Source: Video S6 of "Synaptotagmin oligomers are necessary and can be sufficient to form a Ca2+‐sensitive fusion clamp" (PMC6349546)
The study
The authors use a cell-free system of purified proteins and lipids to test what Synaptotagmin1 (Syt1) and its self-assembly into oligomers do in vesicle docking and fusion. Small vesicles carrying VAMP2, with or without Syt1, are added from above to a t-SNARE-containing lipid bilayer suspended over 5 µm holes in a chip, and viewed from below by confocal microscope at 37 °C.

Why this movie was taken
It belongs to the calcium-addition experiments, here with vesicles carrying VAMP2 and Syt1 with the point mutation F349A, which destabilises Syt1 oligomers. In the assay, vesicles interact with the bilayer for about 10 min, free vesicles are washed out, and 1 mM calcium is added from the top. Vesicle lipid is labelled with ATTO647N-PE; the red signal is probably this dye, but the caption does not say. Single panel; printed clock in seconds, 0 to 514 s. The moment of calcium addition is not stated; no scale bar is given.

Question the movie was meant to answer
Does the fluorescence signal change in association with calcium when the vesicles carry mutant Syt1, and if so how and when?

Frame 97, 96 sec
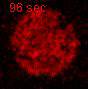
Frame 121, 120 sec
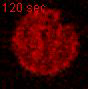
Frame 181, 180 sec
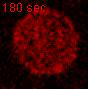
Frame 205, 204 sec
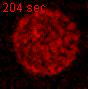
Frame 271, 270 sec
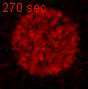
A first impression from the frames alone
The spread signal persists for over 400 s instead of diffusing away. Frames: signal fills the hole to a sharp edge from about 92 s to the end, finishing about 17% below its early plateau. Known: fusion to a fluid bilayer continuous with the chip usually gives a rise and then a fall as lipid dilutes. Inference: the dye pool is confined to the hole, is being resupplied, or is not freely mobile bilayer lipid (for example hemifused or flattened labelled membrane). The dark surroundings do not prove confinement, because the chip itself could block or quench signal when viewed from below.

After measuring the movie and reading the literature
Released vesicle dye stays in one hole
In one hole of one movie the spread vesicle dye stays for about seven minutes by the printed clock with 17% net loss; the paper's Figure 2B already shows hole-wide dye persisting with the same mutant, and why it stays was not tested.

The deciding tests are absent: no bleaching of the hole after calcium, no second membrane dye in this movie, no content dye. And the only comparable movie disagrees: persistence is seen in 1 of 2 hole-wide movies. What follows concerns one hole.

When calcium reaches docked F349A Syt1 vesicles, a bright patch bursts at about 77 s and the hole lights up. The reader said the light stays; it does. Signal rises from 45 to 102 grey levels and ends at 85, a 17% loss. The loss is not steady: an early decline, then a plateau from 188 to 430 s (-0.005 +/- 0.003 %/s), then a step near 438 s. Whole-hole dips and the step occur without edge blurring, so defocus is not supported; illumination or axial shift remain possible. The centre loses more than the rim, 23% against 10%.

Dye freely diluting into a large unlabelled fluid membrane, at the paper's 2.2 um2/s, would leave 7% at 10 s. That simple expectation fails here. Weak exchange, a finite or already labelled patch, resupply, or immobile labelled membrane could each explain it. I favour the first group (about 50%). A flat signal before the event cannot exclude supply balancing bleaching.

The paper already shows this persistence. Its text says fluorescence rapidly diffuses away, but in Fig. 2B the F349A hole has hole-wide dye at 6 of 6 time points from 10 to 60 min before calcium, and both genotypes' holes are filled one minute after. The NBD bilayer also appears only as a disc, so dark surroundings say nothing about confinement, as the reader warned. On gold-coated pores, others found lipid exchange through dark rims, which speaks against assuming a sealed rim.

In wild-type S5 the hole fills, then falls to 56% of peak in about 3 s. Frame interval and pre-event decay differ, so no genotype claim follows.

Filling takes about 4.7 s, and a dark wedge about 1 um wide lasts over 10 s, against under a second for fluid lipid. The wedge was picked as the darkest area and was dark beforehand. Staggered fusion could slow filling, and if frames were really 147 ms apart, as Methods state, filling would match ordinary diffusion and the plateau would last about 60 s.

Verdict: real in one hole; the persistence is visible in source Fig. 2B though not discussed; only a continuous trace beyond one minute after calcium is added; cause untested.

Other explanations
1. Resupply from further fusion or labelled surrounding membrane, about 20%. For: total hole signal doubles (152k to 323k), more than the visible blob obviously supplies. The pre-event slope is zero (+0.03 +/- 0.04 %/s), but that is a net value: it could mean little bleaching or bleaching offset by supply, so resupply is not excluded. Against: no new bright arrivals stand out in the sampled frames; the plateau does not require supply.
2. Spread dye is not freely mobile bilayer lipid (hemifused, flattened or adherent membrane, dispersed docked vesicles), about 20%. For: slow fill, wedge, partly fixed texture, growing fixed spot. Against: low contrast (CV about 0.15); the wedge was selected as darkest and was dark beforehand; staggered fusion while calcium arrives (5-10 s) can slow filling; rim-bound immobile vesicles are reported in Methods.
3. Illumination, detection or axial artefact making the plateau, about 5%. For: whole-hole dips and the step scale brightness without blur. Against: brightness recovers to plateau after each of the three dips.
4. Other, about 5%.
Separate caveat, clock: Methods say 147 ms for all images but S6 prints about 1 s per frame (S2 also; S5 about 0.15 s). If S6 were really 147 ms per frame, the plateau is about 60 s and fill tau about 0.7 s, which ordinary fluid diffusion predicts. Not testable here. Persistence would still exceed open dilution (about 1% at 60 s), but rival 2 would lose its timing support.
Genotype difference: not claimable from 1 hole each with different acquisition; S5 also decays before its event (tau about 15 s; 4.3 s afterwards) and Fig. 2B has a filled wild-type hole at 1 min.

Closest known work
Nearest: PMC6349546 (source, opened), Fig. 2B: same mutant, dye and hole, hole-wide dye persisting 10-60 min. Left as new: only the continuous post-calcium trace beyond 1 min, in 1 hole.
PMC4499801 (passages opened): pore-spanning membranes on gold-coated 1.2 um pores; dark rims are quenched membrane, and bleaching one region depletes the whole patch. Same: a dark surround does not mean no membrane. Differs: gold support, and exchange through the rim was shown, which speaks against assuming a sealed rim.
PMC8071798 (passages opened): diffusion 2-4 fold slower on supported parts, too little alone to hold dye 400 s by my model.
PMC7220375 (passages opened): same assay later; vesicle signal falls, annulus rises after calcium; long persistence is not discussed in the passages read.

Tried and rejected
Saturation or repeated frames as cause. Defocus as cause of dips and step, which I first favoured: edge width does not broaden. 'No bleaching, so no resupply': withdrawn, because a flat pre-event trace is only a net result. The 17% as smooth diffusive loss: rejected. Frame-to-frame texture correlation (about 0.45 at short lags, 0.37 at 200) shows a partly fixed pattern but is not a mobility test. Genotype comparison: rejected, 1 hole each. Pre-event vesicle positions do not persist: the old blob falls from 4.07 to about 1.0 of mean and pre/post maps correlate only 0.10-0.29. One script returned nothing and was rerun in parts.

